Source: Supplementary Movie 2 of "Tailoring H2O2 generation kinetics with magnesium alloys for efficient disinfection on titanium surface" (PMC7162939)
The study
The authors join titanium to magnesium alloys so that hydrogen peroxide (H2O2) forms at the titanium surface, and test H2O2 solutions and the metal pairs on E. coli and on zebrafish embryos.

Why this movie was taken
It belongs to a set of six (Movies 1 to 6) filming the heart of live embryos at 72 hours post-fertilization (hpf): an untreated control, then 10, 20, 50, 100 and 200 µM H2O2. By the listed order this one is 10 µM; no label in the frames confirms the dose. Embryos were put in H2O2 at 6 hpf; the text gives a 2 h treatment. The line is Tg(cmlc2:EGFP), in which cardiac tissue carries green fluorescent protein, so green marks the heart. Single panel, green fluorescence on a dark field. No clock or scale bar is visible in the frames supplied; the frame interval and pixel size are not given. Heartbeats in the study were counted over 15 s.

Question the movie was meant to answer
What do the shape and motion of the heart look like at 72 hpf in an embryo exposed to this dose of H2O2?

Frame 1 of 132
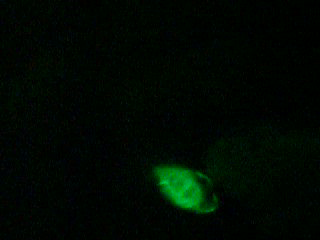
The heart of a 72 hpf zebrafish embryo is a two-chambered pump: blood enters the thin-walled atrium from the veins over the yolk, crosses the atrioventricular canal, and is ejected by the thicker-walled ventricle into the outflow tract. The cmlc2 (myl7) promoter drives EGFP in cardiomyocytes, so the signal outlines heart muscle, while blood and endocardium stay dark. In healthy embryos, a pacemaker at the venous inflow starts each beat; the atrium contracts, conduction slows at the canal, and the ventricle follows, typically two to three times a second at this age.

Exposure began at 6 hpf, during early gastrulation, before the heart tube formed. If treatment lasted only 2 h, the movie probes lasting effects on heart building, looping and rhythm rather than the acute action of H2O2 on beating muscle.

Here the heart has differentiated muscle and at least two distinguishable regions. The dense, strongly EGFP-positive body is probably the ventricle, and the thin curved wall around a dark lumen, facing a faint glow that is probably yolk, is probably the atrium, open and holding blood. The chambers sit close together and partly overlap, as expected after looping, and the heart is not drawn out into a string. One frame cannot establish beat phase, rate or pumping strength.

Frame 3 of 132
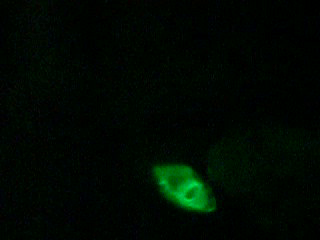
The heart is beating, and this interval probably catches atrial contraction filling the ventricle. The thin yolk-side wall moves inward over two frames and its dark lumen almost disappears, as expected if atrial muscle is shortening and expelling blood. Meanwhile the ventricle changes from densely fluorescent to a clearer wall around a darker interior, consistent with relaxed muscle being stretched as blood enters; stretched muscle puts less EGFP in the light path. These reciprocal changes support the earlier chamber assignment.

Between the two chambers, a strongly EGFP-positive ring surrounds a small dark opening. This is probably the myocardial collar of the atrioventricular canal seen obliquely, though a remnant of the atrial lumen inside its contracted wall could look similar. The blood itself is unlabelled, so flow is inferred from wall motion. Atrium and ventricle thus appear to work in alternation in this embryo, but a single partial beat cannot give rate or regularity.

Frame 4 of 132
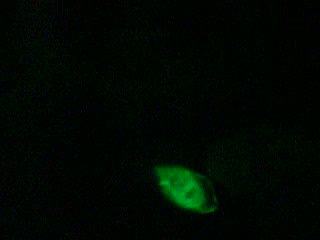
The heart has moved into the opposite half of its cycle: the ventricle is probably contracting while the atrium relaxes and refills. On the yolk side, the thin atrial wall again bows outward around a dark lumen, as expected when relaxed muscle is stretched by venous blood. The ventricle's dark interior has meanwhile filled in with EGFP signal and its yolk-facing shoulder has drawn in slightly, consistent with shortening, thickening muscle closing down the cavity and ejecting blood.

The opening between the chambers is smaller and less distinct. Narrowing of the atrioventricular canal during ventricular contraction would fit, but the doubled atrial outline suggests motion blending within this frame, which could also soften the opening. The ring looks fainter only because the whole heart is recorded about a fifth dimmer than one frame earlier; relative to the rest of the muscle it is unchanged, while the ventricle has become brighter.

The atrium has thus gone from open to nearly empty to open again within four frames, showing that its muscle both contracts and relaxes promptly relative to the sampling. Such sparse sampling per beat cannot resolve conduction delay, and rate remains unknown.

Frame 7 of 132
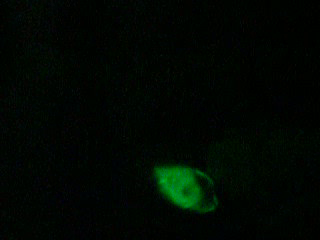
The heart is carrying on through the phase begun in the last note: the atrium keeps filling while the ventricle is probably still contracted. The lumen widens in two steps. First the EGFP-dense muscle withdraws toward the ventricular end (frames 4 to 5); then that edge holds nearly still while the thin atrial wall bows further outward, most near the ventricle and hardly at all at the venous end. Shortening ventricular muscle may be pulling the canal region away from the venous inflow and helping draw blood in early, with venous inflow then stretching the wall, though rotation of the overlapping chambers could look similar. The ventricle's nearly uniform signal fits thickened muscle around a small cavity.

The small dark opening persists beside a clearly open atrium, so it is unlikely to be the remnant atrial lumen considered earlier; the atrioventricular canal or a residual ventricular cavity remains possible. It is a narrow slit at first and becomes rounder and darker now, as the atrium reaches its widest, so a canal that had narrowed may be starting to reopen.

Frame 6 repeats frame 5, so filling covers three new images rather than four. That still outlasts the preceding emptying, as expected if passive refilling is slower than active contraction, but one cycle cannot establish rhythm.

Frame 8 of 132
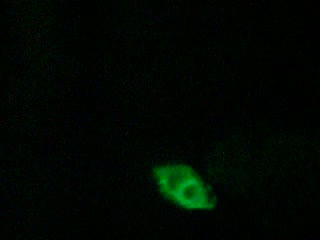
The atrium has contracted again, beginning the second atrial emptying seen here. Its lumen, wide open one frame earlier, is now only a small pocket at the venous end, and the thin yolk-side wall has collapsed inward against the denser muscle. The ventricle has relaxed at the same time: its nearly uniform EGFP signal has given way to a dimmer interior bounded by a clearer wall, probably as blood arriving from the atrium stretches it.

The ring between the chambers is sharper and its opening wider, as it was during the first atrial contraction. This recurrence favours an atrioventricular canal that opens for ventricular filling and narrows during ventricular contraction, though changing overlap or tilt could contribute.

Most of the atrial emptying fits between two successive images, after filling over several, fitting active contraction against slower refilling. Frame 6 was a repeat, so only four image intervals separate this emptying from the first, and this one is caught slightly earlier in its course because a pocket of lumen remains. One beat therefore lasts somewhat more than four image intervals; without the frame interval, this gives no rate.

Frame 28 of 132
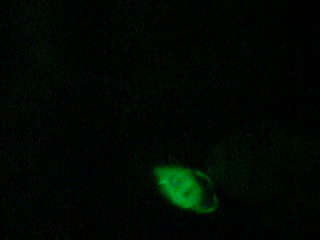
The heart is still beating with both chambers alternating, and its overall form is unchanged after several further cycles. In the latest beat, the atrium is nearly empty in two successive distinct images (frames 23 and 25; frame 24 is a repeat) while the ventricle remains open around a dim interior. The atrium then reopens as ventricular EGFP signal becomes denser, ending with a wide atrium and a compact, probably contracted ventricle. This order fits atrial contraction leading ventricular contraction, with blood transferred between them.

The opening between the chambers is round early in ventricular filling but has become a slit before the atrium reopens. It remains narrow now, supporting canal narrowing, although a tilting canal or compressed cavity could look alike.

The atrium thus empties quickly, stays small briefly, and widens as the ventricle contracts, so the earlier contrast between brisk emptying and slower filling holds. Chamber extents recur without visible progressive dilation, collapse or arrest, so wall mechanics appear stable over this stretch. Whether this dose alters rate or output requires timing and the control.

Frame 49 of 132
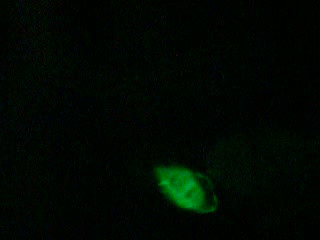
The heart keeps its two-chamber alternation after many more beats, and now the atrium is partly refilled while the ventricle contracts. In the latest cycle, the atrium goes from widely open to nearly empty between successive images as the ventricle opens around a dim interior. It is still small in the next new image (frame 47) and reopens only now, as ventricular signal becomes denser. Filling therefore lags the emptying and follows ventricular shortening, although the doubled atrial wall now may reflect motion blending.

The opening between the chambers is widest just after the atrium collapses and becomes a slit while the ventricular interior is still dim. That order argues against a simply compressed ventricular cavity and fits canal muscle narrowing before full ventricular contraction, probably limiting backflow, though tilt remains possible.

Both ends of the heart stay nearly fixed while the boundary between the chambers shifts. Chamber size, shape and EGFP pattern match earlier beats, so contraction shows no visible deterioration; rate and dose effect remain unresolved.

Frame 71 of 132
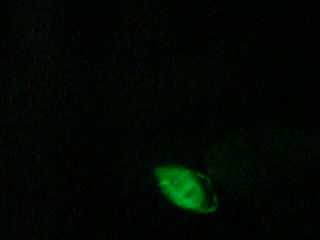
The heart still pumps with the same two-chamber alternation, and its muscle shows no lasting change in chamber form or EGFP pattern. Now the atrium is refilling around a dark lumen while the ventricle becomes more uniformly fluorescent, probably by contracting. In the preceding beat, the atrium reached its widest extent and was nearly empty in the very next image (frames 66 and 68; frame 67 is a repeat) as the ventricle opened; it was still small one image later.

The opening between the chambers is again rounded at atrial emptying and narrows before the ventricular interior fills in, but it never disappears. If it is the canal, its myocardial collar constricts without fully closing. A seal would then need the endocardial cushions or early valve leaflets, which this reporter leaves dark, so the persistent gap is not evidence of backflow. In other zebrafish embryos, a leaflet that closes during atrial filling can be present by this age (PMC8794269).

A similar filling state returns here after four new images, the present one slightly less full, so a beat still lasts a little over four images. Nothing suggests slowing.

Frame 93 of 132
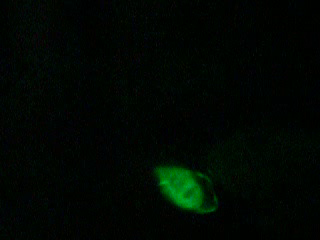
The heart is still pumping at a stable level, with atrium and ventricle alternating and neither chamber dilating, thinning or stalling over these further beats. Now the atrium is well into refilling around a dark lumen while the ventricle, densely and evenly EGFP-positive, is probably contracted.

The latest beat adds an ordering detail: the opening between the chambers is already rounding when the atrium is widest and the ventricle still mostly dense. In the next new image the atrium is nearly empty and the ring is sharp around a wider opening. Canal muscle may therefore begin relaxing late in ventricular contraction, before atrial contraction drives most of the transfer, although tilt as the chamber boundary shifts could look the same. The opening is a slit again as atrial refilling begins.

Similar filling states are again four new images apart, the present one slightly less full, so the beat length matches earlier cycles with no sign of a rhythm change. Preserved wall motion does not exclude a subtle effect of this dose on rate or output.

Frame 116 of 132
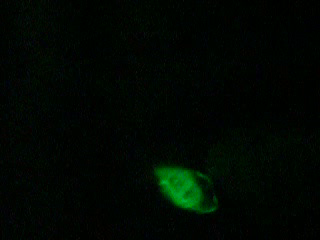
The heart keeps its alternating two-chamber beat late in the movie, and its muscle shows no lasting change. The atrium is again well filled beside a densely EGFP-positive, probably contracted ventricle, with chamber extents close to those many beats earlier.

The latest beat catches the canal sequence a moment later than before. The opening between the chambers is round while the outer atrial wall still bows outward, but the atrial lumen has just begun to narrow as the dense muscle starts back toward the yolk. In the next image the outer wall has collapsed, the ventricular interior is dim and the ring is sharp. With the earlier beat, where rounding was under way at the widest atrium, this places the start of rounding at or just before the start of atrial emptying. Ventricular relaxation may let the canal region recoil as the atrium begins to contract.

The atrial wall now looks interrupted on the yolk side, but was more continuous earlier in this beat, so thin, stretched muscle near the detection limit is likelier than muscle loss. Similar filling recurs after four new images, within the earlier beat length, giving no sign of slowing.

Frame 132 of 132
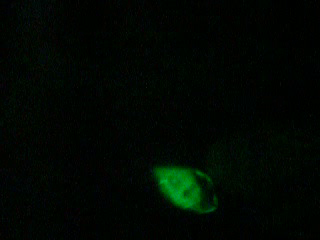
The heart finishes the recording still pumping, with the atrium now near its fullest and the densely EGFP-positive ventricle probably contracted. Within the last beat, the canal opening rounds while the atrium is at its widest. In the next new image the atrium is nearly empty, with a sharp ring beside a dim ventricle. The opening is a slit one image later, before the ventricle becomes dense, again suggesting that the canal narrows ahead of full ventricular contraction.

The atrial wall is more continuous as the lumen narrows and grows patchier as filling proceeds, supporting stretch-thinned muscle rather than a lasting gap.

The atrium is about as wide as four new images ago but has not yet begun to empty, so this beat, like the others, lasts longer than four images. Over the whole recording the heart makes about 18 beats of 4.6 images each, the same in the first and second halves, with timing scattered by only about 2% of a beat. Overall, this embryo built a looped heart with alternating chambers and a regular rhythm, and showed no visible decline while filmed. Subtle effects of the presumed 10 µM dose on size or output would require the control, a scale and timing.

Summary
The heart of this 72 hpf embryo works as two muscular chambers in alternation. The cmlc2 promoter labels their cardiomyocytes with EGFP, while blood stays dark. The probable atrium fills (frames 4 to 7), then largely empties by the next image (frame 8) as the ventricle relaxes and its interior dims. The atrium refills as ventricular muscle shortens and its EGFP signal becomes denser. Flow is inferred from wall motion.

Of the 132 frames, 48 repeat the one before, leaving 84 distinct images. Counted in these, the heart makes about 18 beats of 4.6 images each (about 7.4 file frames), identical in the first and second halves, with timing scattered by only about 2% of a beat and no missed beat. The apparent cycles of five to seven frames came from the repeats and imperfectly matched phases. Overlaying all beats, the atrium empties within about a quarter of a cycle and refills over roughly 60%. Its widest and narrowest extents do not drift, so the muscle contracts steadily without visible dilation or weakening.

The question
The movie shows clearly that this embryo has a compact, apparently looped heart with a thin-walled probable atrium and a denser probable ventricle (frames 1, 28, 132), and that the chambers alternate in a regular rhythm. The heart is neither string-like nor arrested, and no chamber is visibly swollen.

The untreated control (Movie 1) beats every 4.7 images, within 2% of this heart, and has a similar outline, if both were filmed at the same speed and scale. So nothing here points to an effect of 10 µM H2O2. The other doses examined do not line up: about 6.7 images for 20 µM, 4.7 for 100 µM and 5.8 for 200 µM. Single embryos therefore probably differ for reasons besides dose. Beats per minute, chamber size and output cannot be given without frame interval and scale; pericardial fluid would be dark in this reporter; and the dose is inferred from movie order.

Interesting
The opening between the chambers begins to round while the atrium is widest, is largest midway through atrial emptying, and is a slit before the ventricle turns dense (frames 125, 127, 128). Canal muscle may constrict early, helping limit backflow while leaflets, which can form by 72 hpf in other embryos (PMC8794269), are still immature. I am fairly sure of the sequence, less of the cause, since tilt could mimic it, and a dark patch hides this region in the control. Fast light-sheet imaging of muscle, endocardium and red cells would test it.

Both ends of the heart stay nearly fixed while the boundary between chambers shuttles. Ventricular shortening may therefore draw blood into the atrium, although the atrial wall also bows outward. The motion is clear, but its role in filling is a guess. Three-dimensional wall tracking with venous flow measurements, before and after selectively weakening ventricular contraction, would test it.

The outer atrial wall looks patchy when stretched (frame 132) and closes up as the lumen narrows, beat after beat. Thin muscle near the detection limit is likely; uneven cardiomyocyte coverage is possible. A membrane or nuclear cardiomyocyte reporter, compared between control and treated siblings, would separate these.

